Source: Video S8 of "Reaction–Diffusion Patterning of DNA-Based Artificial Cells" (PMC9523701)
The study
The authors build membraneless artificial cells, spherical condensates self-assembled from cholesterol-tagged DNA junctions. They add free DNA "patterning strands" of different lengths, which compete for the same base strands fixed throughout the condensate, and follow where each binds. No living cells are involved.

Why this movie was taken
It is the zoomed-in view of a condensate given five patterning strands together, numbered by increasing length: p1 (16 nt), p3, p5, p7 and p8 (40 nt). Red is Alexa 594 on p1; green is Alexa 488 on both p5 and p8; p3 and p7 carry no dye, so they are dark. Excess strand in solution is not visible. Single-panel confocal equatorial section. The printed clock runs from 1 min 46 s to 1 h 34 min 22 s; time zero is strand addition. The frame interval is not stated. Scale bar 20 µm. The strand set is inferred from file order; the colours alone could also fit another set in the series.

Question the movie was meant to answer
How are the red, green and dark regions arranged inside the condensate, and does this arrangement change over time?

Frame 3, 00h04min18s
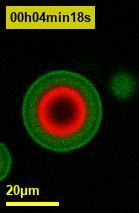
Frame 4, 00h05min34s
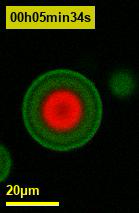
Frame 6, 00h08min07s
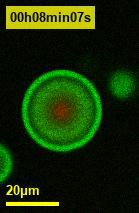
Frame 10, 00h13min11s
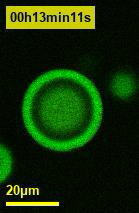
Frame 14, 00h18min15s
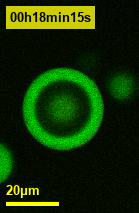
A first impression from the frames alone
The p8 front seems to start late: its steady diffusion-limited run extrapolates back to several minutes after strand addition. Frames: rim thickness in the notes is about 2 µm at 5.5 min, just over 2 at 8 min, 3.3 at 13, 4.5 at 18, 6 at 24.6, over 8 at 36 and nearly 12 at 48.7 min. Established: in a diffusion-limited shrinking core, the function 1-3x²+2x³ (x = core radius/condensate radius) rises linearly from time zero. My rough calculation from these rounded values is close to linear from 13 to 49 min, but extrapolates to an apparent start near 7 min rather than zero. The rim also barely thickens between 5.5 and 8 min, while p1 is being expelled. Inference: p8 advance is held back early. Possible causes are traffic or competition from the other strands, slow supply through a depleted layer of solution around the condensate, or slow mixing. A stagnant solution layer also gives radius-squared scaling, so the scaling reported in the summary would not separate it from diffusion inside the mesh. The notes tested the law only after 20 min.

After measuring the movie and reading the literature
Longest DNA strand enters slowly, even when alone
In all four zoomed movies the longest DNA strand seems to start 5 to 9 minutes late if pure diffusion is assumed, including the movie where it is alone, so interference from other strands is not needed; slow entry at the droplet surface fits best in most, not all, condensates and was not tested directly.

The first reader noticed that the outer p8 rim, read through the shrinking-core law for diffusion, seems to start about 7 min after strand addition, and suspected that other strands might hold p8 back. The extrapolation stands: tracking the p8/p7 border from 6.85 min on, the diffusion function is nearly straight and meets zero at 8.7 min. Synthetic images of ideal diffusion, measured the same way, meet zero within half a minute of addition. Before 6.85 min p5 and p8 share a dye and cannot be separated, so the claimed pause between 5.5 and 8 min cannot be tested.

In this condensate a true dead time is not needed. The rim thickens at about 0.23 µm/min along a line passing near time zero, with exponent 0.94 where diffusion gives 0.56. The lag appears because a square-root-like law is extrapolated through near-linear growth.

Competition fails the reader's own test. With p8 alone the intercept is 8.5 min; with p1 and p8, 5.1; with p1, p6 and p8, 7.6. Across zoomed movies and large views, 11 of 13 condensate fits give 4.5 to 8.7 min; the two exceptions are small and out of focus. A simulated five-strand system with free entry has no lag. Other strands may slow the front overall, 0.23 against 0.33 µm/min, in one condensate each. A depleted or badly mixed solution is also unlikely, because p5 and p1 fronts in the same condensate extrapolate to within half a minute of addition, but this rests on 5 and 3 points.

The best remaining reading is slow passage of p8 through the surface, in series with diffusion. It beats a dead time in 4 of 4 zoomed half-level tracks and 5 of 5 in-focus p8-alone condensates, with an entry coefficient of 0.29-0.41 µm/s in 9 fits. Three results go against it: a dead time fits better in both in-focus five-strand condensates of the large view and in one blur-model track, and a slow rise of surface concentration fits better in 2 of 4 zoomed tracks. The cause was not tested by any perturbation.

Much of this is implicit in the source paper. Its fitted entry rate for p8 (Fig. S11) means surface concentration builds up over 25-50 min, and running that boundary gives a lag of about 12 min with p8 alone. Fronts in Fig. S4 are near-straight. The authors do not state the lag, linear growth or size scaling in what I read. Linear oligonucleotide fronts and interface resistance are known in other condensates.

What might be new is a surface barrier stronger for the longest strand. The p1/p3 boundary, also linear, speaks against that selectivity. It needs p5 or p1 alone, and a concentration series, tracked from the first seconds.

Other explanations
1) Traffic or competition as the cause of the lag: about 7%. Against: equal lag with p8 alone, and shorter lag with two strands; the simulated five-strand system with free entry gives -0.02 min, or 2.3 min with a tenfold slower last displacement. For: the five-strand front is slower overall (0.23 against 0.33 µm/min, one condensate each), and the two five-strand large-view condensates look more like a true dead time.
2) Depleted stagnant layer or slow mixing: about 13%. Against: the p5/p3 boundary and p1 leading edge in the same condensate extrapolate to 0.4 and 0.15 min (only 5 and 3 points, one condensate), so a common 8-min supply delay is unlikely; an unstirred sphere has entry coefficient D/R near 6.5 µm/s for free-solution D near 100 µm²/s, about 20 times the fitted value (inference). For: the p1/p3 boundary gives 1.5 min, and the authors warn of early flow and mixing.
3) Slow binding at the front: about 5%. Single-strand simulation with kon 5e3 and 2e4 /M/s gives 1.0 and 0.2 min.
4) Front that changes the material, as in ballistic fronts: about 12%. For: near-linear growth. Against: only 3-4% radius increase and no bright accumulated front; constant speed fits worse than resistance in 4 of 4 zoomed movies, by twofold in p8 alone (0.30 against 0.15 µm).
5) Clock error or blur: under 5%. Four separate clocks would need similar errors; blur acts the other way.

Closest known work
Nearest: PMC9523701 (source; opened, with SI): same data, slow entry fitted as kin. What is left over: front-position law, apparent lag, near-linear growth and R-scaling. PMC12373509 (opened by passages), Ballistic diffusion fronts in biomolecular condensates, 2025: oligonucleotide front linear in time in DNA condensates; differs by a liquid ssDNA coacervate, about fourfold swelling, a bright sharp front and an arrested-to-dynamic mechanism. PMC11424094 (opened by passages), The exchange dynamics of biomolecular condensates, 2024: interface resistance can limit exchange; differs by treating exchange of condensate material (FRAP), with no binding front. PMC11583213, Enzyme-Responsive DNA Condensates, 2024 (not opened; abstract only).

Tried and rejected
Step-plus-erf blur model of the five-strand rim: unstable before about 24 min, so half-levels were used. First half-level search in p1+p6+p8 locked on a wrong minimum and gave a meaningless 3.1 min; corrected to 7.6, blur model 7.5. First p5 line included a misassigned point at 8.1 min (-9 min); without it 0.4 min. The two smallest large-view condensates (R 6.2 and 7.7 µm, out of focus) gave negative intercepts and were excluded by the focus criterion; the size test therefore has 5 p8-alone condensates, and 2 five-strand ones are too few for a size test. Dead time plus diffusion is rejected in the 4 zoomed half-level tracks but NOT in the 2 five-strand large-view condensates, nor in the p1+p6+p8 blur-model track. Not done: stop-strand movies; a joint fit of all strands with resistance against ramp.

